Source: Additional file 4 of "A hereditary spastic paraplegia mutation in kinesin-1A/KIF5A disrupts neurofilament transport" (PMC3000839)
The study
The authors use live imaging of cultured mouse cortical neurons to test whether N256S, a mutation in the motor domain of kinesin-1A (a proposed anterograde motor for neurofilaments), has any effect on neurofilament movement in axons.

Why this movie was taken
It is the mutant example, to be compared with neurons expressing GFP-NFM alone or with added wild type kinesin-1A. The neuron, from a newborn mouse and 8 to 12 days in culture, co-expresses N256S-kinesin-1A (not visible) and GFP-NFM, which incorporates into neurofilaments and makes them bright. The field shows one axon with a gap, a natural discontinuity in its neurofilament array, between bright stretches. Proximal is left, distal is right. Single-channel widefield epifluorescence, 1 s exposures at stated 4 s intervals; movies lasted 15 min (181 frames here, which would fit about 5 s per frame). Field width 67 µm. Focus was occasionally adjusted by hand during filming.

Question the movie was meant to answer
What do the neurofilaments in and beside the gap do over time, and if any move, in which direction and how far?

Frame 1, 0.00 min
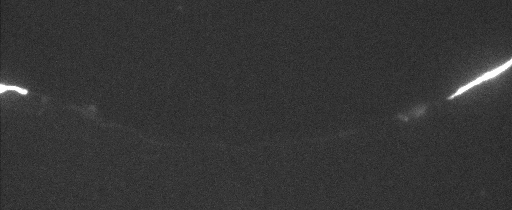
This axon carries its neurofilaments in two dense arrays separated by a gap of roughly 58 µm along its curved path. Neurofilaments are long, flexible polymers of NFL, NFM, NFH and partner subunits that fill the axon and help set its calibre. Work in other cultured neurons shows that they also travel along microtubules, in fast bursts in both directions broken by long pauses (PMC9410771). Kinesin-1 is the proposed anterograde motor and dynein the retrograde one. N256S lies in the kinesin-1A motor domain; in vitro it slows the motor and interferes with wild-type partners without weakening microtubule binding (PMC3510046). The unseen mutant could therefore impair anterograde runs, and perhaps retrograde ones if the opposing motors depend on each other. The gap makes this testable, because a single filament leaving either array would stand out against a nearly empty stretch.

At the start, no distinct bright filament lies within the gap. The axon itself is continuous, traced by a faint curved thread that is probably unassembled GFP-NFM, though sparse, weakly labelled polymer is possible. The faint patch closest to the proximal array extends sideways from the axon and is probably a short side process. The wider patch beyond it, and the one ahead of the distal array, may be small varicosities holding more diffuse protein. The proximal array ends bluntly, while the distal one tapers to a fine tip, suggesting that only a few filaments reach furthest back into the gap. One frame cannot show whether any of them are moving.

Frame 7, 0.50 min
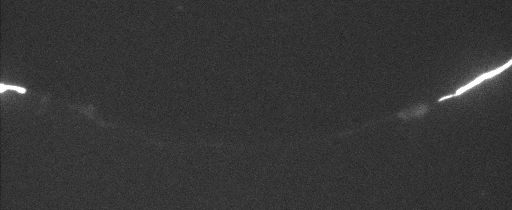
A thin filament, or a small bundle, is working its way retrogradely out of the distal array, so neurofilaments here can still move with mutant kinesin-1A present. Its leading end slid about 0.9 µm into the gap, withdrew by nearly as much within the next 5 s, then advanced again in uneven steps for a net gain of roughly 1.3 µm. The thicker array behind it stayed almost still, so this is not movement of the whole axon. The proximal array is active too: its end edged about 0.35 µm anterogradely by 0.33 min, then fell back about 0.6 µm within 5 s, releasing nothing.

Such a rapid reversal fits sliding better than growth by subunit addition, since neurofilaments are known to lengthen slowly. Dynein probably pulls the distal end proximally, while an opposing motor or elastic recoil from entanglement in the array draws it back. The exposed end bends as it re-emerges, so straightening of slack could account for some of the advance. Its trailing end remains hidden, and it has not yet left the array.

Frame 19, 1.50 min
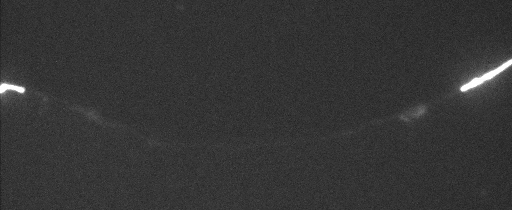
The exposed filament, or small bundle, has reversed and slid anterogradely back into the distal array, so its retrograde excursion did not become a crossing of the gap. For most of the minute it was stalled, with its end wavering by only about half a micron and bending slightly. Then, within 10 s just before 1.50 min, it withdrew roughly 3 µm, at 0.3 µm/s or faster. The thicker array end also drew back a little, by under 1 µm, and is now blunt.

A pause followed by a rapid run resembles the stop-and-go transport known in other neurons, and disassembly would probably not clear the filament so abruptly. Anterograde motion is therefore still possible with N256S-kinesin-1A present, perhaps driven by endogenous kinesin-1. Elastic recoil after dynein let go is an alternative, since the filament's other end stays hidden and the array end shifted too. The proximal array slipped another 0.5 µm retrogradely by 0.67 min and then recovered most of it, still releasing nothing into the gap. Its moves came well before the distal withdrawal, so the two edges are not being pulled together.

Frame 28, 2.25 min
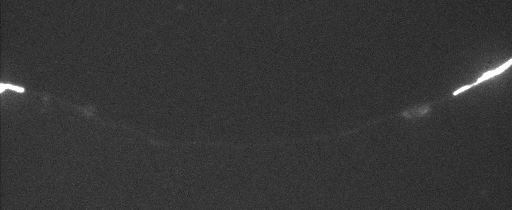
Neurofilaments at the tip of the distal array are rearranging, and one filament or thin bundle is again pushing retrogradely into the gap. Its end crept about 0.7 µm proximally by 1.83 min, slipped back roughly 0.5 µm, then advanced about 1 µm between 2.00 and 2.17 min, for a net gain near 1.3 µm. The repeated change of direction suggests that retrograde pulling, probably by dynein, keeps being opposed by an anterograde motor or by tethering.

Meanwhile the thick part of the array drew back, and a narrow neck now lies about 3 µm behind the tip. Neighbouring filaments have therefore probably slid or bunched distally while this one moved the other way, which would indicate that filaments here move independently rather than as one locked bundle. The neck could also mark the filament's trailing end nearing release, but it is still attached or overlapping. The proximal array is unchanged, and nothing is crossing the gap.

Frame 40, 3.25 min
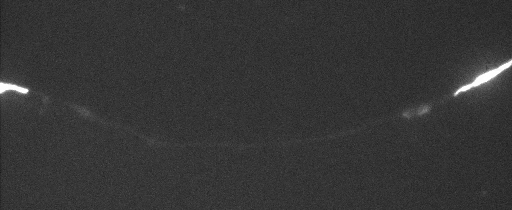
Neurofilaments are now shifting at both edges of the gap, and the proximal array shows its largest anterograde advance so far. Its end withdrew about 0.5 µm by 2.58 min, then crept roughly 1 µm into the gap by 3.25 min, a net gain near 0.5 µm. The nearest faint patch, a side process, hardly moved, which argues against the whole axon stretching. The second patch, probably a varicosity, swung about 0.6 µm proximally and then partly back, much as the array did, so local movement of the axon's contents may contribute. The advance is slow compared with a typical transport run, so hindered pulling by an anterograde motor is possible, but the end also straightened and may simply have taken up slack.

At the distal array, the protruding tip gained only about 0.4 µm retrogradely, then slipped back between 2.92 and 3.08 min. Its blunt end became ragged and then finely tapered as the bright bulk shifted toward the array and the neck began to fill in. Probably some filaments in a small bundle slid or folded back anterogradely, leaving one or a few exposed. This weakens the idea that the neck marked imminent release. Nothing has detached or crossed the gap.

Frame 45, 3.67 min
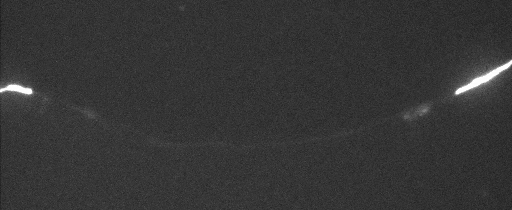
The proximal array is now advancing anterogradely, and the movement involves its neurofilaments, not just its exposed tip. After a brief slip of about 0.2 µm, the end crept roughly 0.7 µm into the gap between 3.42 and 3.67 min. The array arched more as it advanced, and its proximal part, forked at the field edge by 3.50 min, thinned to a single narrow strand. This weakens my earlier idea that straightening slack explained the advance. Probably one or more filaments are being pushed or pulled distally, with a trailing end perhaps just entering view. The nearest faint patch stayed put, which argues against axon drift, although the next patch shifted about 0.6 µm distally.

At the distal array, the tip withdrew about 0.6 µm, then returned for no net gain. The neck has filled in as the array became smoother and more uniform, so filaments probably redistributed along it. Neither array has released a filament into the gap.

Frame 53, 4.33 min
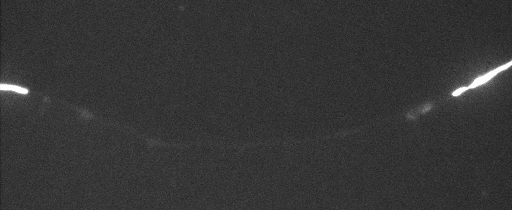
The proximal array has given back its advance. Its end crept another 0.3 µm into the gap by 3.92 min, then jerked about 0.6 µm retrogradely by 4.00 min and drifted back slightly more, ending roughly 0.5 µm behind its 3.67 min position. During the jerk the thick part of the array slid proximally by about 1 µm or more and filled the narrow strand at the field edge, while the arch flattened. The nearest faint patch stayed fixed, so this was probably filaments sliding within the axon. My suggestion that a trailing end was entering view now looks doubtful: the strand was more likely a temporary thin region. A slow advance ending in a quick return suggests an anterograde motor losing its grip against tethered filaments, or dynein taking over.

At the distal array, the tip wavered by about 0.5 µm in each direction, and a neck reappeared roughly 2 µm behind it, so filaments there are still redistributing. Neither array has released a filament.

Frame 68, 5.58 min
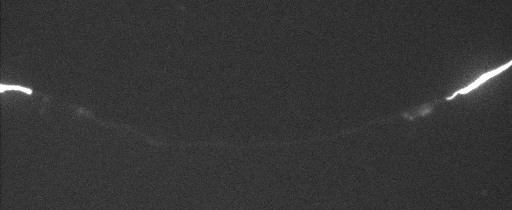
One filament or thin bundle at the distal array is again being drawn retrogradely, but slowly, as if held by its neighbours. By 4.50 min the neck behind the tip had filled in and the end had curled into a small hook. The hook then opened into a thin, exposed strand that crept about 0.9 µm into the gap by 5.00 min, stalled until 5.33 min, and gained perhaps 0.2 µm more. Roughly 2 µm of it now protrudes, slightly wavy, from a thicker, blunt array end. Dynein may be pulling against entanglement or an opposing motor. The uncurling hook means that released slack supplied part of the advance, and sliding of the bulk away from the tip probably helped expose the strand.

The proximal array wavered by about 0.3 µm, then advanced anterogradely roughly 0.5 µm between 5.33 and 5.58 min. The second faint patch moved distally at the same time, so local axon movement may contribute, although the nearest patch stayed put. No filament has left either array.

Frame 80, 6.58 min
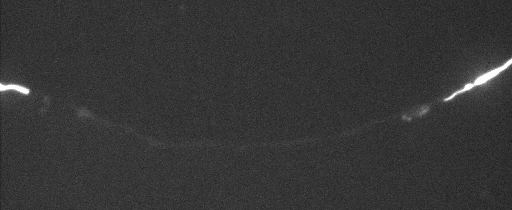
Most neurofilaments at the distal array's edge have drawn back anterogradely, while one filament or a thin bundle held its forward position. Between 5.58 and 5.92 min the thick end of the array retreated about 2.4 µm, yet the exposed tip barely moved. The protruding strand therefore roughly doubled in length because its neighbours slid or gathered distally, not because it was pulled into the gap. This supports independent sliding of filaments, possibly by endogenous kinesin-1, although elastic bunching of the bulk would look similar.

A small swelling about 3 µm behind the tip now sits just proximal to a tight neck and has barely shifted since 6.08 min. It may be a folded filament or overlapping ends, so release remains unproven. The strand stalled until 6.42 min, then edged about 0.3 µm retrogradely by 6.58 min.

The proximal array lost most of its recent advance, slipping back about 0.35 µm by 5.92 min and then pausing. Nothing bright has entered the gap from either side.

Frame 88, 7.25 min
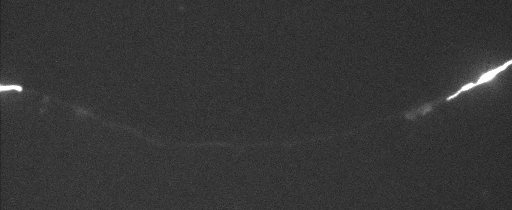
The proximal neurofilaments are moving retrogradely, further than needed to cancel their advance at 5.58 min. The end of the array barely moved until 6.67 min, slid back about 0.5 µm in the next 5 s, then crept more slowly, for a total near 0.9 µm. Its downward arch flattened, but straightening alone should push the end out into the gap, so filaments were probably drawn toward the cell body, by dynein or by recoil of tethered neighbours. The nearest faint patch stayed fixed, and the second dipped only about 0.3 µm proximally and returned, so local axon movement can explain little of this.

The distal strand still wavers without escaping. Its tip advanced about 0.3 µm retrogradely by 7.00 min, then slipped back roughly 0.5 µm by 7.17 min, curling briefly. The swelling behind it merged into a smooth taper by 6.83 min and later reappeared, longer. It was therefore more likely transient bunching or folding than the end of a filament about to detach.

Deep in the gap, two barely detectable brightenings crept 2 to 3 µm, one distally and one proximally. They are only about a fiftieth as bright as the exposed strand, so they are more likely organelles or local swellings holding diffuse GFP-NFM than neurofilaments. No bright filament has entered the gap.

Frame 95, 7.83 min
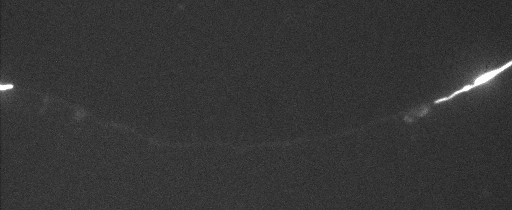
Neurofilaments at both edges of the gap moved retrogradely, each mostly in one short burst. At the distal array, the exposed filament or thin bundle was pulled about 1 µm further into the gap between 7.33 and 7.42 min, then crept another 0.6 to 0.7 µm. The swelling behind it and the thick bulk barely shifted, so this time the strand lengthened because its tip moved, not because its neighbours withdrew. Dynein is the likely motor, although slack from the bunched swelling could have fed some of the advance.

The proximal array drifted back about 0.3 µm until 7.75 min, then withdrew another 0.9 µm within 5 s. The nearest faint patch stayed fixed and the second shifted only slightly, so filaments probably slid within the axon, by dynein or by recoil of tethered neighbours. The two bursts came about 25 s apart, which argues against one shared pull along the axon. No filament has detached, and the gap is widening from the proximal side while narrowing from the distal side.

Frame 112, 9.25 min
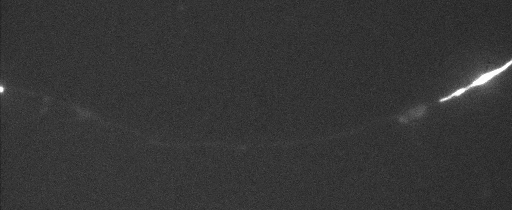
The proximal neurofilaments keep retreating retrogradely, leaving only about 0.5 µm of the array in view. The end briefly hooked at 8.08 min, straightened, slid back roughly 0.75 µm between 8.33 and 8.75 min, then slowed nearly to a stop, for a total of 1.1 to 1.3 µm. The nearest faint patch stayed fixed and the second elongated and shifted about 0.6 µm distally, so local axon movement is an unlikely cause. Dynein-driven sliding is more plausible, though recoil of tethered filaments out of view could also draw the end back.

At the distal array, neurofilaments moved in opposite directions within a few micrometres. The swelling crept about 1 µm toward the gap, mainly after 8.50 min, while the tip withdrew roughly 0.7 µm anterogradely between 8.75 and 9.00 min, shortening the thin strand. Separate filaments probably slid past each other, or one folded between opposing pulls. The gap has now widened on both sides, and no filament has visibly crossed it.

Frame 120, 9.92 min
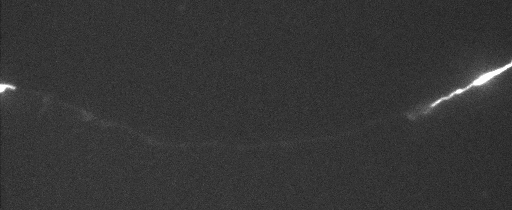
The proximal array has reversed and is now advancing anterogradely, so its neurofilaments can still be driven distally with N256S-kinesin-1A present. Its end moved about 0.5 µm by 9.33 min and paused. Then a thin filament or bundle slid 0.7 µm out of the blunt end between 9.58 and 9.67 min and crept further, for a total near 1.5 µm. The thicker part hardly followed this second burst, and the nearest faint patch stayed fixed, which favours independent sliding, perhaps by endogenous kinesin-1. Unfolding of a hidden loop remains possible.

At the distal array, the filament tip stalled until 9.67 min, then ran about 1.6 µm retrogradely within 10 s. The swelling behind it slimmed in place, so dynein probably drew out bunched or folded filament. The faint varicosity ahead shifted roughly 1 µm distally, opposite to the tip, so axon drift cannot explain the run. The gap is narrowing from both sides, but nothing has detached.

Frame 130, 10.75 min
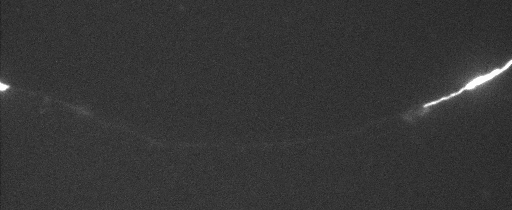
Distal neurofilaments ran both ways within a minute: the exposed filament or thin bundle slid back anterogradely, then was pulled retrogradely past its starting point. By 10.33 min its tip had withdrawn about 1.3 µm, mostly after 10.17 min. The swelling behind it moved the same way and merged into the thick bulk, so sliding of a linked strand is more likely than shortening at the tip alone. The tip then ran 1.3 µm retrogradely within 10 s and crept another 0.8 µm, for a net gain near 0.9 µm. The bulk's edge also ended about 1 µm closer to the gap, so neighbouring filaments probably shifted too. Dynein may have prevailed over an anterograde motor, though release of bunched slack could contribute.

The proximal filament lost its advance, slipping back about 0.7 µm between 10.08 and 10.17 min, then more slowly until 10.50 min. It regained roughly 0.3 µm by 10.75 min. The nearest faint patch stayed fixed, so the axon itself did not drift, but the second patch moved about 1 µm proximally as the array slipped. Local flow of axon contents may therefore add to sliding or recoil. Nothing has detached.

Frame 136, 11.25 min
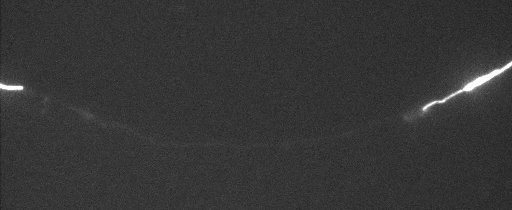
The proximal neurofilaments have resumed anterograde movement and now reach beyond their 9.92 min advance. Their end hardly moved until 10.92 min, ran about 1.3 µm into the gap over the next 10 s, then crept on more slowly, for a net gain near 1.9 µm. As it set off, the thick, blunt array end became a slim rod of nearly even width, so bunched or folded filaments probably drew out as they slid distally. An anterograde motor, possibly endogenous kinesin-1, could pull them, although elastic unfolding may supply part of the advance. The nearest faint patch stayed fixed, which argues against axon drift. The second patch moved nearly 1 µm distally, starting as or just before the array ran, so shared local flow may contribute, but it is too small to explain the whole advance.

The distal strand stalled: its tip gained about 0.4 µm retrogradely by 10.92 min, then gave most of it back. By 11.25 min it had buckled into a wave while the bulk behind stayed nearly in place, suggesting compression by an anterograde push or a loss of retrograde tension at the tip. Neither array has released a filament.

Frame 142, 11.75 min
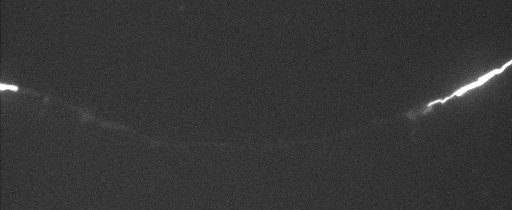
Opposing movements at the distal array are compressing its exposed filament or thin bundle. The earlier wave straightened by 11.33 min, so that buckling was brief, and the tip then held nearly still until 11.58 min. From about 11.50 min the edge of the thick bulk moved roughly 1.3 µm retrogradely, and after 11.58 min the tip withdrew about 0.9 µm anterogradely. The strand shortened from roughly 6 to 4 µm and buckled into a zigzag, while the bulk slimmed and became wavy. Dynein probably slid filaments in the bulk proximally as an anterograde motor or lost tension moved the tip the other way. The strand folding back into the bulk could produce part of the same change.

The proximal neurofilaments gave back about 0.75 µm of their advance by 11.42 min, then stalled. The nearby faint patches barely moved, again favouring local sliding or recoil. No filament has left either array.

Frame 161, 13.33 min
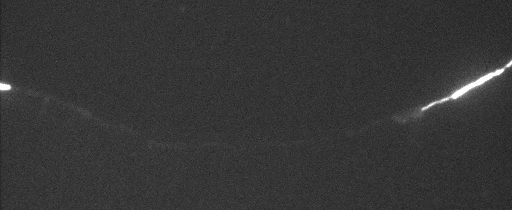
The neurofilaments at both edges of the gap are creeping retrogradely, at about 0.01 µm/s on average and without the micrometre-sized bursts seen earlier. At the distal array, the buckled filament or thin bundle smoothed and then straightened between 12.50 and 12.83 min, showing that the compression was temporary. Its tip advanced only about 0.8 µm in all, so renewed retrograde tension, probably from dynein, may mostly have taken up slack. The faint varicosity ahead moved about 1 µm proximally, so local axon movement could also explain some of this advance.

The thick bulk's edge moved first, sliding about 0.8 µm the same way by 12.17 min, and then held, giving back at most 0.3 µm. From about that time a neck thinned at the bulk's far end. It closed briefly near 13.0 min and reopened by 13.17 min, so the bulk is now joined to the array behind it by only a narrow strand. Filaments there probably slid proximally with the bulk faster than others followed.

The proximal array withdrew about 1 µm, while the nearest faint patch stayed fixed, consistent with dynein-driven sliding or slow recoil. No filament has detached or crossed the gap.

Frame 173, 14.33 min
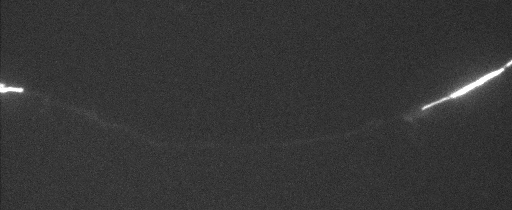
The proximal neurofilaments have reversed again and are now advancing anterogradely, more than recovering their last retreat. Their end crept about 0.6 µm into the gap by 13.83 min as the array thinned, slipped back roughly 0.5 µm by 14.00 min, then ran about 1.6 µm distally within 20 s. Thicker material and a second short strand appeared behind the leading rod during this run, so neighbouring filaments probably moved too, although a folded filament would look similar. An anterograde motor, perhaps endogenous kinesin-1, could drive this, with unfolding as an alternative. The nearest faint patch stayed fixed, again arguing against axon drift.

The distal filament or thin bundle stalled. Its tip wavered by about 0.5 µm and returned, while its bends straightened by 14.33 min, suggesting restored tension. The varicosity ahead moved roughly 1 µm distally without carrying the tip, which weakens my suggestion that local axon movement explained the earlier creep. Neither array has released a filament into the gap.

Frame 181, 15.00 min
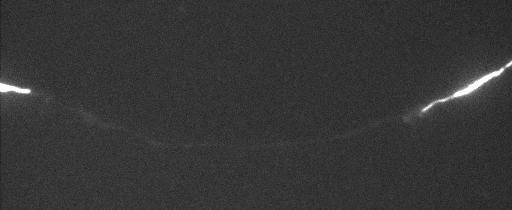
The proximal neurofilaments are still advancing anterogradely, but more slowly than in the burst before 14.33 min. Their end crept about 0.7 µm by 14.67 min, stalled, then edged forward for a net gain near 0.9 µm. The short second strand was gone by 14.58 min, and a thick wedge of polymer then filled in behind the leading rod, so neighbouring filaments probably followed or bunched there. The nearest faint patch stayed fixed.

The distal filament or thin bundle bent gently near 14.67 min, then buckled into a sharp zigzag between 14.83 and 14.92 min. Its tip withdrew about 0.5 µm anterogradely in those 5 s, more than enough to supply the folded length, so the strand probably buckled because it lost retrograde tension or was pushed back at its tip. By 15.00 min the tip had returned and the zigzag had relaxed into a broader bend. The bulk's far end is still joined to the array behind it only by a narrow neck.

Over 15 min, neurofilaments moved both ways with N256S-kinesin-1A present, but only by short, mostly reversed excursions, and none visibly crossed the gap. This axon alone cannot show whether the mutant altered how often, or how far, they move.

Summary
This axon carries neurofilaments in two dense arrays separated by a gap of about 58 µm along its path. In other neurons, filaments run along microtubules in both directions, with long pauses. Here filaments at both edges slid, paused, reversed, bent and bunched, but none visibly crossed.

The proximal array wavered from the start, advanced anterogradely by 3.83 min, and retreated after 6.67 min until only about 0.5 µm remained in view at 9.25 min. It then recovered in steps, including about 1.3 µm in the 10 s after 10.92 min and 1.6 µm in 20 s before 14.33 min. It ended about 0.4 µm ahead of its start.

At the distal array, a filament or thin bundle advanced retrogradely, withdrew about 3 µm within 10 s before 1.50 min, then re-emerged. Retrograde bursts near 9.75 and 10.4 min left its tip roughly 3.6 µm further into the gap by 11.25 min. It then mostly stalled and buckled, holding about that position at 15.00 min. Opposing motors, probably kinesin-1 and dynein, acting on tethered filaments could explain this, with elastic recoil contributing. In other cultured neurons, neurofilaments often fold back on themselves and shuttle as if in a tug-of-war (PMC9410771).

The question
The movie answers this partly. Filaments beside the gap moved in both directions, typically 0.3 to 2 µm per excursion and up to about 3 µm, with frequent reversals. Retrograde advance of the distal tip is clear between 7.25 and 11.25 min; the proximal array's retreat shows from 6.67 to 9.25 min and its recovery from 9.25 to 15.00 min. By the end the gap had narrowed to roughly 53 µm, mostly from the distal side. No distinct filament detached or crossed. Within the gap, only barely detectable brightenings crept 2 to 3 µm around 7 min, in both directions, far too dim to be filaments like those at the edges. By contrast, in the paper's GFP-NFM example one filament about 16 µm long left its array and crossed a similar gap in about 3 min, and one also crosses in the wild type kinesin-1A example. These are chosen examples, so the contrast suggests, but cannot establish, an N256S effect on frequency or distance. Hidden trailing ends leave whole-filament travel and motor identity unresolved.

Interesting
1. The distal tip stalled for about 4 min after reaching the faint varicosity (11.25 and 15.00 min). Crowding or disordered microtubules there might block filaments. Confidence is low, since tethering could coincide. Co-imaging microtubules and organelles, and comparing pauses inside and outside varicosities, would test it.

2. The distal strand buckled repeatedly (11.25, 11.75 and 14.92 min), at 11.75 and 14.92 min as its tip withdrew toward the bulk. Filaments may bear compression when retrograde tension fails or an anterograde motor pushes the tip back. The bending is clear; its cause is uncertain. Cutting the strand with a laser, or acutely inhibiting dynein, would separate motor force from stored slack.

3. From about 12.2 min to the end, apart from a brief closure near 13.0 min, only a narrow neck joined the distal bulk to the array behind it. This bulk may be a short bundle, loosely linked and close to separating. Confidence is low to moderate. Photobleaching beyond the neck, with a wider field, would show whether it moves as a unit.

